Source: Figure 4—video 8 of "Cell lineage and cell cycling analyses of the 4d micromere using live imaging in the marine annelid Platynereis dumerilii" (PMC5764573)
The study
The authors inject Platynereis embryos with mRNAs for fluorescent reporters, film them by confocal microscopy, and trace by hand the descendants of one early cell, the 4d micromere. Its two daughters are the left and right mesoblasts (ML and MR).

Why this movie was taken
It is one of a series in which one sub-lineage of ML is highlighted in the same embryo (Sample A), here 6ml, a daughter from the sixth division of the left mesoblast. The D quadrant was injected at the four-cell stage; the uninjected part stays dark. Grey shows the merged reporters: HistoneH2A-mCherry (nuclei), mVenus-Cdt1(aa1-147) (nuclear cell cycle reporter) and EGFP-caax (membranes). Spots are manually placed nuclear markers: blue/cyan, ML lineage; yellow, 6ml sub-lineage; orange, partly traced MR lineage; pink, putative primordial germ cells. Single panel, 3D rendering in posterior view; the paper says this video set also includes a 360-degree rotation. Stacks every 10 min for about 12 h from 8 h post-fertilization, at an estimated 26–28°C. Printed clock 0:00:00 to 12:00:01; scale bar 20 µm.

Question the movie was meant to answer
Where do the descendants of 6ml lie over time relative to the rest of the ML lineage?

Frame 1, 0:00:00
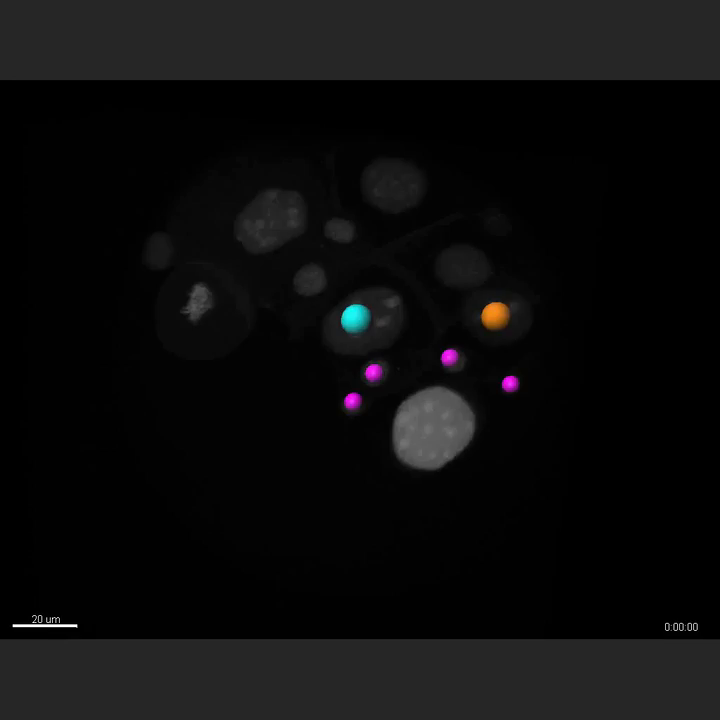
In this spiralian embryo, the 4d micromere has already split into left and right mesoblasts, ML and MR. These stem-like cells bud off daughters in series, many of them by unequal division, and from other work are known to build the trunk mesoderm on each side. Only descendants of the injected D quadrant carry the histone, Cdt1 and membrane reporters, so the dark remainder is unlabelled embryo, not empty space. Because the reporters are merged, nuclear brightness alone cannot be read as cell cycle phase.

ML and MR lie side by side, each still a single marked cell. Four putative primordial germ cells with small nuclei lie beside them, two near each mesoblast. This fits what is known from lineage work: each mesoblast's first two divisions are strongly unequal and set aside tiny germline candidates. The large, speckled, unmarked interphase nucleus nearby probably belongs to the yolky 4D macromere. ML contains two compact bright chromatin patches, possibly mitotic chromosomes, though one frame cannot settle this. Another D-quadrant cell is clearly in mitosis, with condensed chromosomes in a rounded cell body.

6ml does not exist yet, since ML must divide several more times. The movie will test where its progeny settle relative to the older and younger ML daughters.

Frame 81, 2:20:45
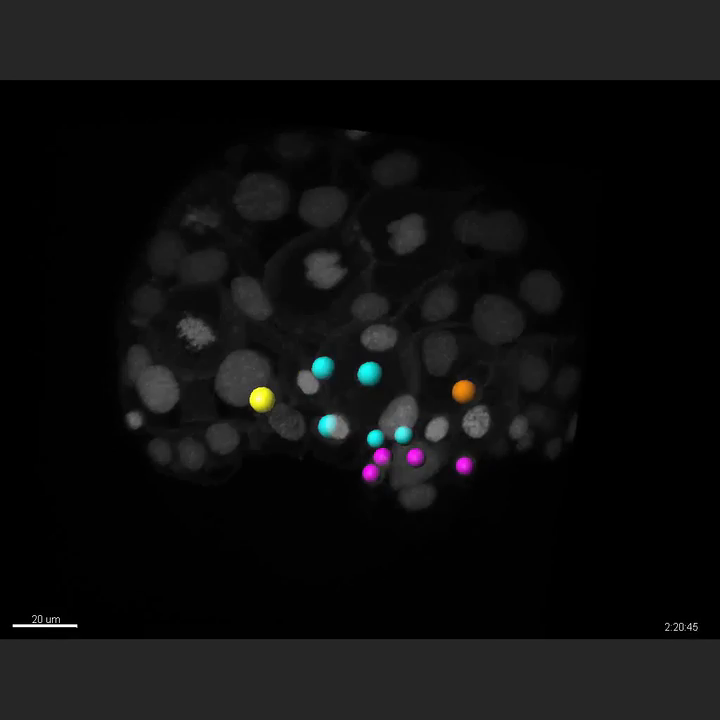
ML is now working as a stem cell: it divides repeatedly, leaving a daughter behind each time while one large ML cell persists. Two small daughters appeared first, by about 0:20 and 0:42, and have stayed near the midline beside the putative germ cells. A third appeared lateral to them by 1:14, then 6ml by 1:52. If the two germline candidates are counted as 1ml and 2ml, these are 3ml to 6ml. The newest marked cell, on ML's lateral side, is 7ml, as a companion trace of the same embryo confirms. ML's remaining volume must shrink with each division unless it regrows.

6ml was born farther lateral than its older sisters and remains the outermost ML descendant, still undivided. ML's division axis has probably turned sideways, although displacement by neighbours could contribute. MR's single marker reflects partial tracing.

Surrounding D-quadrant cells have multiplied, several now in mitosis. The cell with the large speckled nucleus, probably 4D, has divided too: its chromosomes are condensed in a rounded cell about 40 µm wide by 2:03, separate by 2:14, and two dimmer nuclei replace them by 2:20.

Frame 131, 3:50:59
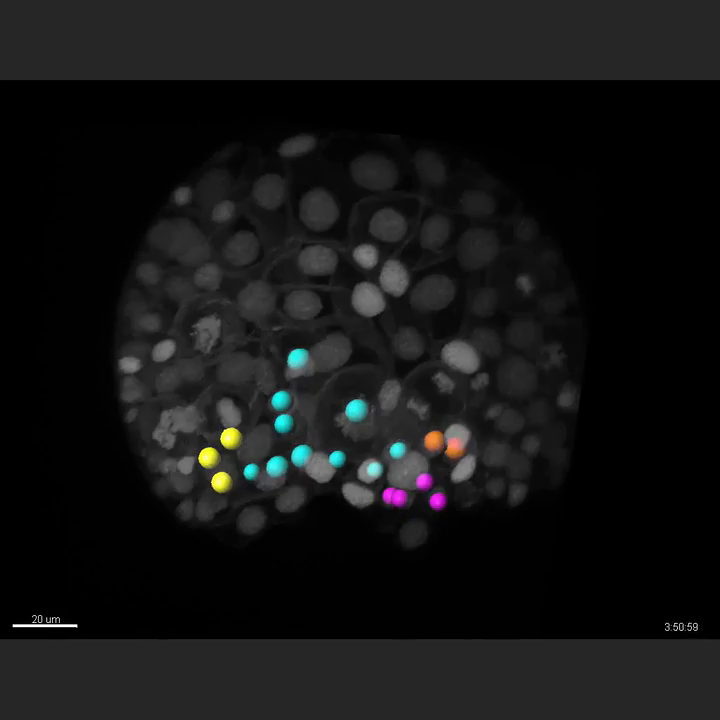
The system has shifted from budding primary daughters to expanding them: the ML daughters are now dividing themselves. Marked ML descendants rise from six to thirteen, counting ML. 6ml divides first, by 2:40, and one of its daughters divides again by 3:34. The lateral sister 5ml has condensed chromosomes at 2:51 and becomes two cells by 3:02. By 3:13, 7ml has divided, and so has ML, whose chromosomes were condensed just before.

This eighth ML division reverses the earlier pattern. Companion traces of the same embryo show that the larger cell, which stays in ML's old place, is the daughter 8ml. The cell that continues the ML line, 8ML, is a smaller one next to the two undivided early daughters at the midline. It is therefore 8ml that is now rounded around condensed chromosomes.

The three 6ml cells remain a coherent outermost cluster, while the other daughters form a band stretching back toward the midline. Birth position thus largely predicts location so far.

The four germline candidates do not divide but draw closer together, fitting other work in which they took up no DNA-synthesis label after 8 h (PMC3348064). Movement of neighbouring cells may carry them passively.

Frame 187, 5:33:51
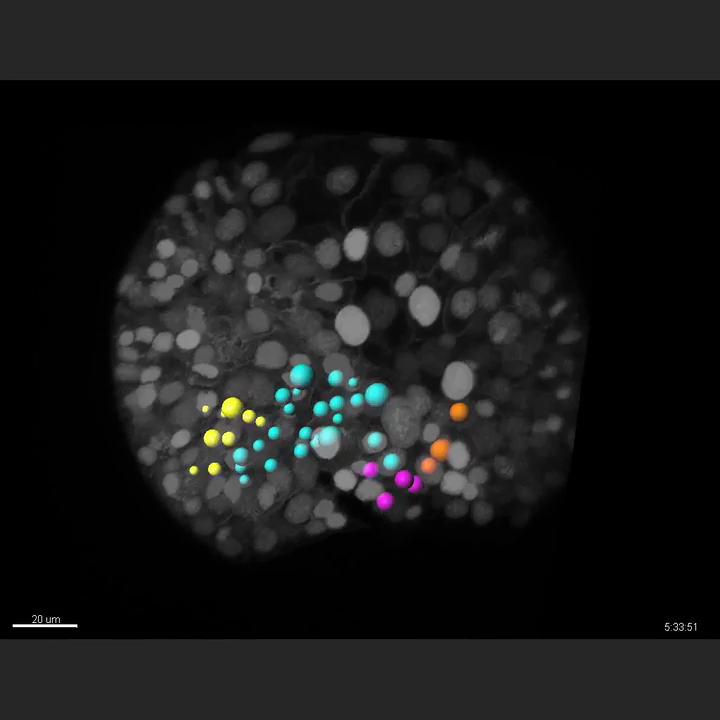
The left mesoblast lineage is now multiplying through ML's daughters: marked descendants rise from 13 to about 33 in under two hours, while 8ML, the cell continuing the ML line, stays single beside the germline candidates. The condensed chromosomes in 8ml at 3:51 did lead to an unequal division, since by 3:58 a small new cell sits on its lateral side and a large cell persists. 8ml thus behaves for a while as a large budding cell in its own right.

6ml's clone goes from three cells to about nine, stepwise rather than in one synchronous wave. Very small markers appear beside large ones, both here and elsewhere in ML's progeny. If marker size tracks nuclear size, other daughters are probably dividing unequally too, though tighter packing and fast cycling without growth could also shrink nuclei.

The 6ml cells stay outermost. Their medial members come close to other ML descendants but do not intermingle visibly, so clonal position still follows birth position.

The two oldest somatic daughters, 3ml and 4ml, become only four cells, which leave the midline for the middle of the band. An 8ml daughter takes their place beside 8ML. All four candidates remain undivided, shifting only within their cluster.

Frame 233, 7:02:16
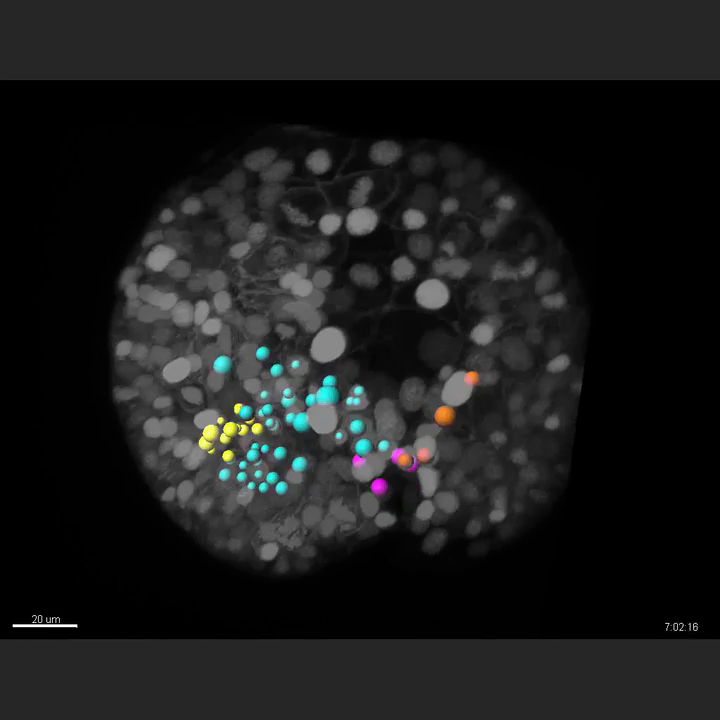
The left mesoblast lineage is still expanding, now rearranging as it divides: marked descendants, including 6ml's, rise from about 33 to roughly 50 in 90 minutes. 6ml's clone keeps pace with that average, from nine cells to about thirteen, while 5ml's clone beside it, on the vegetal-looking margin of the lineage, roughly doubles from six to about twelve.

6ml's cells draw together into a denser cluster. A large member of 7ml's clone meanwhile shifts some 20 µm laterally, nearly to 6ml's level, so 6ml is now flanked by 5ml's cells on one side and 7ml's on the other, yet its own outer cells still lie some 5 µm farther out. One 7ml cell overlaps the clone's medial edge, but a side view of the same embryo shows the clones side by side, so most of this is depth rather than mixing. Crawling, division-driven pushing and whole-tissue shifts are all possible; some unmarked neighbours also move.

At the midline 8ML divides for the first time since its birth, giving two cells beside the germline candidates, so it was slow-cycling rather than arrested. The few 3ml and 4ml cells have moved outward to lie next to 5ml's. All four germline candidates remain undivided, consistent with quiescence, and a traced MR descendant now lies beside them.

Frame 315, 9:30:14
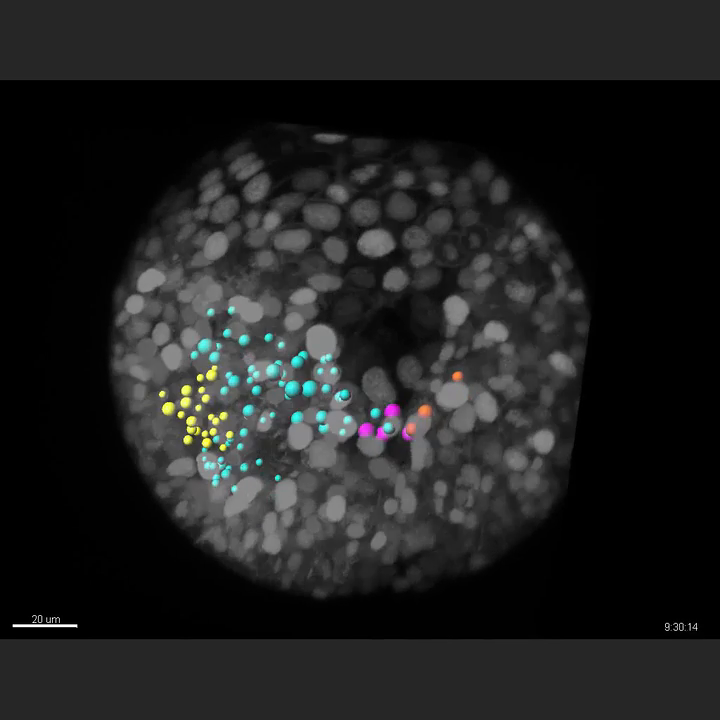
The left mesoblast lineage is turning from a compact band into a broader sheet while it keeps dividing: marked descendants rise from roughly 50 to about 80 in two and a half hours. 6ml's clone goes from about 13 to 22 cells, in step with its relatives. It spreads from a cluster about 15 µm long into a strip about 25 µm long and moves outward, staying outermost. 5ml's cells border its vegetal-looking end and 7ml's its other end and medial side, with slight overlap at the borders, but no 6ml cell has strayed into the lineage's interior.

By 8:14 two similarly large nuclei have replaced the single outsized one; both belong to 8ml's clone, so its large cell probably divided more equally. 8ML, which continues the ML line, is up to three small midline cells. Only two of the few 3ml and 4ml cells can still be picked out, trailing from 5ml's group.

Meanwhile the dark cleft below the germline candidates fills with labelled nuclei, probably surface cells converging from both sides. The four candidates, still undivided, move inward by nearly 20 µm and pack together, now interspersed with 8ML's descendants, and are probably carried by this tissue movement.

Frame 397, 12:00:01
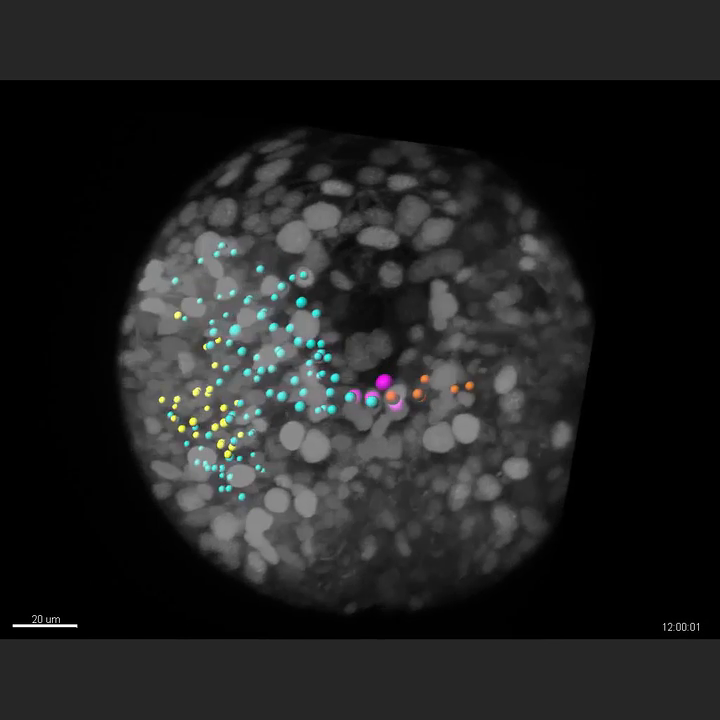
The left mesoblast lineage is now spreading as much as dividing, forming a loose sheet that hugs the edge of the dark, unlabelled region. Marked descendants rise from about 80 to roughly 110. The sheet lengthens from roughly 55 to 75–80 µm, mostly at the end away from 5ml's vegetal-looking group, where 7ml's and 8ml's clones expand. 8ML is represented by five small midline cells, so the continuing ML line is neither large nor fast-dividing. The last traced 3ml and 4ml cells disappear by 10:24; whether they died, hid or were no longer followed cannot be told.

6ml's clone adds few cells, from about 22 to 25, yet stretches to over 40 µm. Nearly all of that comes from four cells that leave the main patch in a file, the leader already apart by 10:57, while the patch itself stays about 20 µm long. Active migration or stretching of surrounding tissue could explain this. 5ml and 7ml cells overlap the clone in this view, though depth alone could produce that. Its cells stay mainly lateral, near where 6ml was born.

All four germline candidates remain undivided across the film, consistent with quiescence. They now sit between 8ML's cells and the traced MR descendants, which have increased to six. This bridges the left and right lineages.

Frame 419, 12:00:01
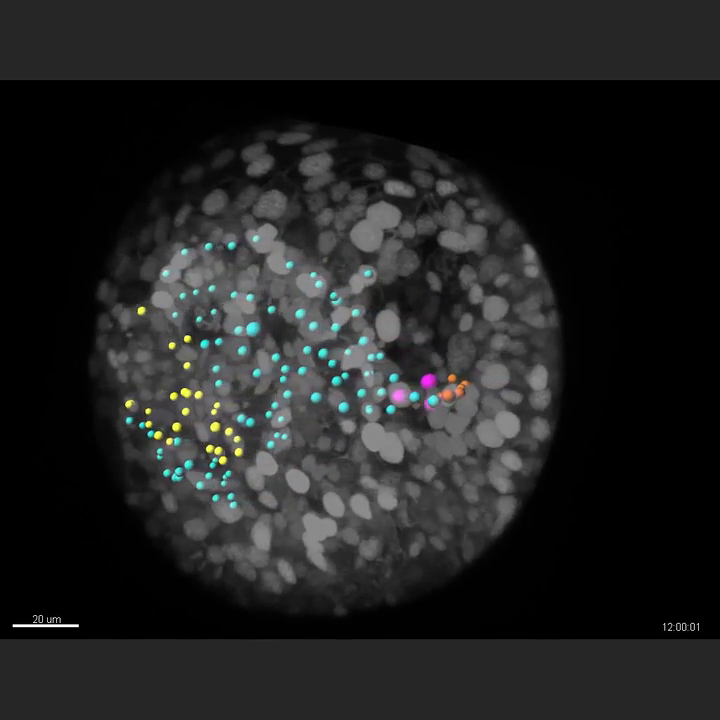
The embryo is the same embryo at the same moment: the clock stays at 12:00:01 while the rendering turns, so the shifting positions reveal depth, not cell movement, division or loss.

The left mesoblast lineage is a curved layer wrapping the flank. Its midline 8ML cells and the germline candidates swing about 10–15 µm one way, while 6ml's and 5ml's cells swing some 7 µm the other way. The midline cells therefore lie nearer the posterior face than 6ml's, which sit deeper, farther around the side. The traced MR descendants collapse from a row into a tight group, so they extend inward from the midline too, and two germline candidates line up along the viewing axis rather than merging.

Several 7ml cells that seemed mixed with 6ml slide away from its medial edge, while 5ml's still appear among its outer cells. 6ml's clone is therefore more coherent in three dimensions than the posterior view suggests, probably occupying its own lateral domain of the mesoderm.

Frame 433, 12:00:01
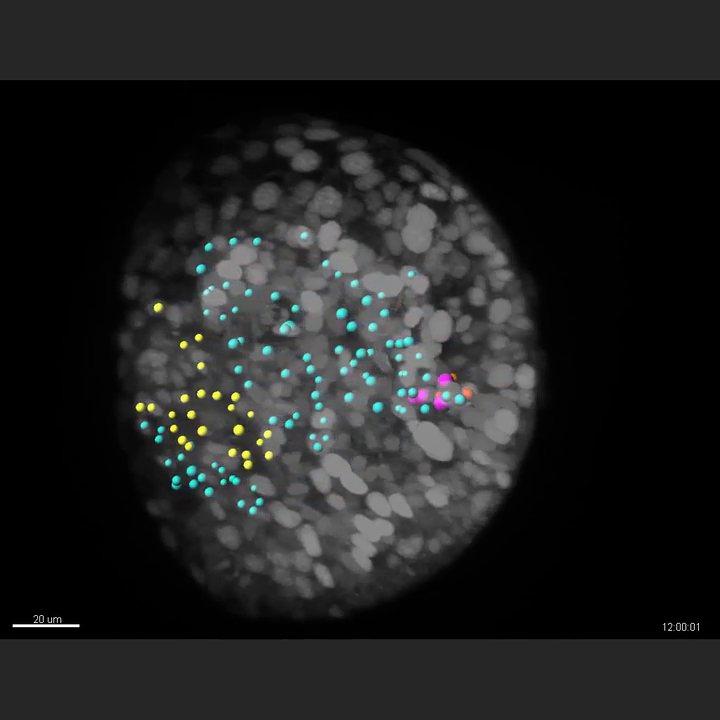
The embryo is still at the same moment (12:00:01) while the rendering keeps turning, so nothing is dividing or migrating; the new view brings the left flank toward us, and the ML sheet spreads to its broadest, nearly 100 µm counting the midline cells.

6ml's clone now reads as a lateral patch about 40 µm across, with four cells trailing away from it in a loose file. Its medial cells swing farther than its outer ones, so the patch curves around the flank instead of lying flat. The ML relatives that seemed to sit among its outer cells now fall into a separate group along its vegetal-looking edge, all 5ml's, with only a few at the border. 7ml's clone forms the next strip toward the midline, then 8ml's, then 8ML's. Descendants of each ML daughter have thus largely stayed together in order of birth, though position alone does not show their fate.

All four germline candidates reappear, within about 10 µm of each other, confirming that none was lost. 8ML's cells and the traced MR cells overlap them along the line of sight, suggesting a compact cluster with depth at the midline.

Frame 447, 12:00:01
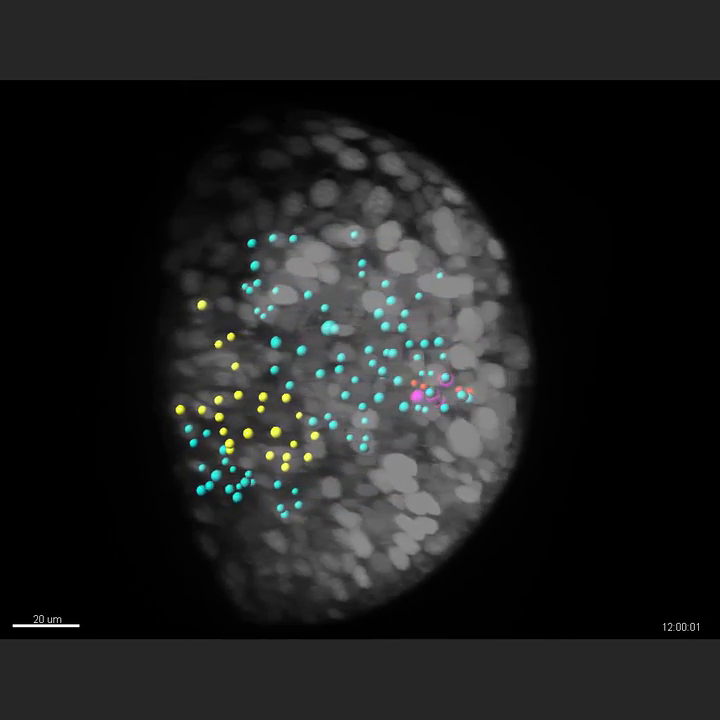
The embryo is still at 12:00:01 and only the viewpoint turns, but the new angle shows how the midline is layered. Flank cells sweep across, while the germline candidates barely shift, so the posterior midline now lies near the embryo's edge in profile. Some MR descendants slip behind the candidates, and ML midline cells overlie them in front. The candidates are therefore sandwiched between left and right lineages in depth, supporting the bridge inferred earlier.

6ml's clone remains one lateral patch about 40 µm across, with about 24 cells including the trailing file of four. Relatives border it medially and along its vegetal-looking edge, with only a few overlapping it. It thus keeps its integrity at a third angle, as expected if sisters stay near their birthplace, although separation does not prove distinct fate.

The labelled embryo narrows to a half-dome and dims toward the far side, probably reflecting limited imaging depth as well as uninjected tissue.

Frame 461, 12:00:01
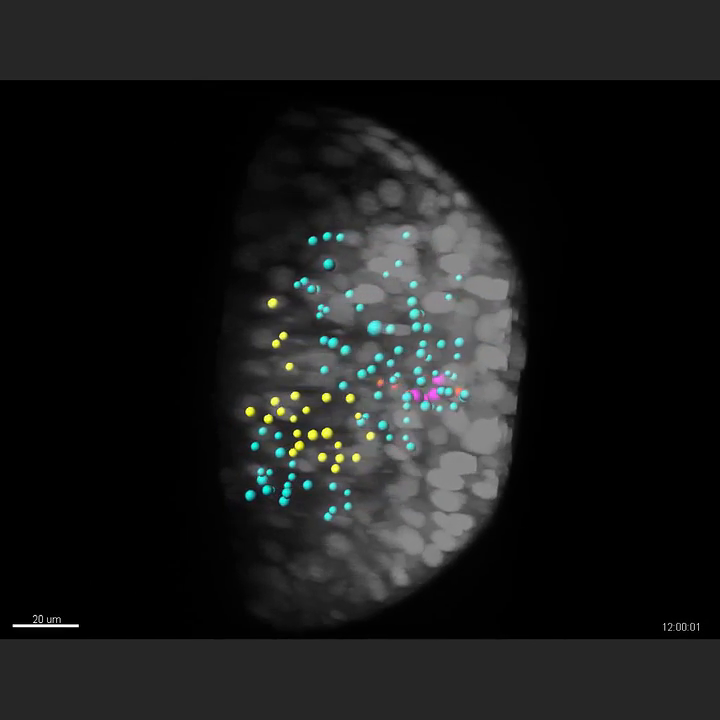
The embryo is still at 12:00:01 and only the viewpoint turns, but a near side-on view now shows how far inside each lineage lies. The left mesoblast lineage forms an internal layer running from the posterior midline forward along the flank, with 6ml's roughly 25 cells and their vegetal-looking neighbours, 5ml's, among the members farthest from the posterior face. The clone stays one patch plus its file of four, with relatives touching mainly at its borders.

The germline candidates and ML midline cells sit some 20–30 µm beneath a layer of large unmarked nuclei, probably mostly surface ectoderm. They lie nearer the posterior face than 6ml does, but are not superficial. The flat, cut-off nuclei at that face mark the edge of the imaged volume, so true depth could be greater.

Two traced MR cells slide opposite to 6ml, emerging past the candidates, which places them across the midline from ML and supports the sandwich arrangement.

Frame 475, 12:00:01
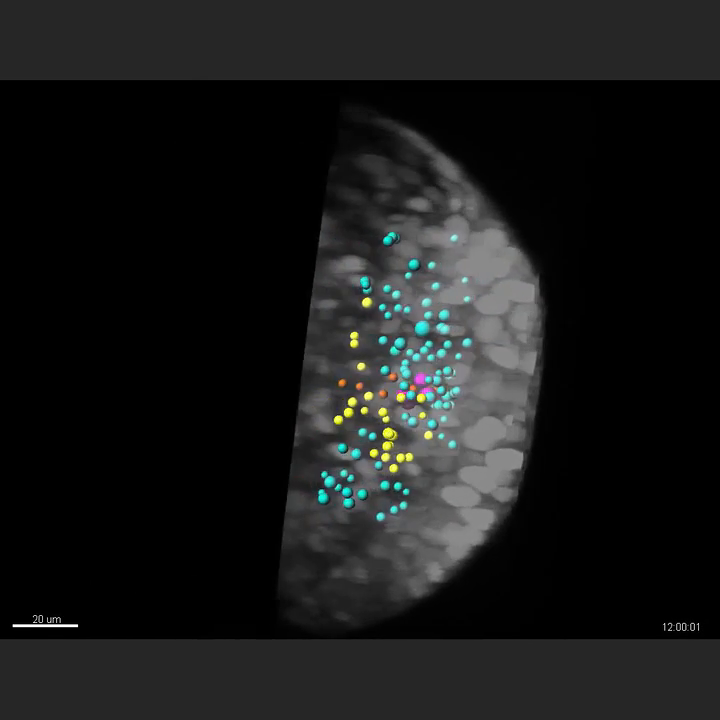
The embryo is still at 12:00:01 and only the viewpoint turns, but this nearly side-on view gives the clearest measure so far of how deep each lineage lies. ML's descendants span roughly 40–45 µm in depth, starting about 20 µm beneath the posterior face; because the layer is still seen obliquely, this is an upper limit on its thickness. 6ml's cells span only about 25–30 µm in depth but over 50 µm across, so the clone is a curved patch within that layer. Its vegetal-looking relatives, 5ml's, reach slightly deeper.

Two medial 6ml cells now overlie the germline candidates, but they swept there as the view turned, so they lie nearer to us on the flank rather than mixed in. The candidates sit about 30–40 µm deep, somewhat more than I estimated earlier.

At least four traced MR cells now extend inward past the candidates to about 6ml's depth, suggesting that the right lineage also runs forward from the midline. The straight inner boundary is probably the stack limit, so deeper embryo remains unseen.

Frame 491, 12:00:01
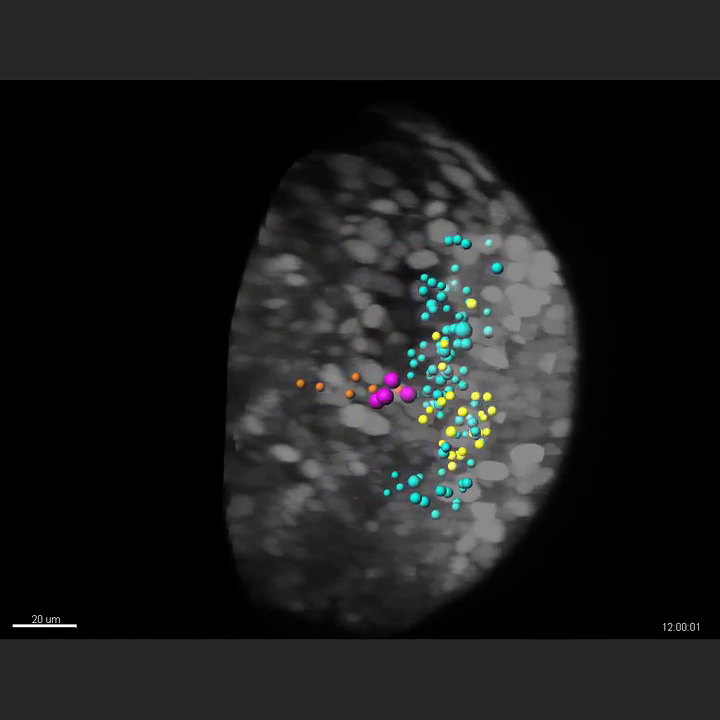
The embryo is still at 12:00:01 and only the viewpoint turns, now past side-on so that the inner face of the imaged volume comes into view. The left mesoblast lineage reads here almost edge-on, as a band about 85 µm long but mostly only 20–25 µm wide, or about 35 µm with its bent end. It is therefore much thinner than its depth seemed from the side.

The germline candidates emerge from behind the ML cells as four distinct nuclei beside the band, and six traced MR cells run away from them in a row about 30 µm long. Flank cells and MR cells sweep in opposite directions, so the order ML, candidates, MR holds from yet another angle.

6ml's cells overlap more relatives here, as expected when a sheet is seen edge-on, so this is not new mixing. A dark pocket borders the band's inner side, probably uninjected or weakly imaged tissue that the mesoderm wraps around.

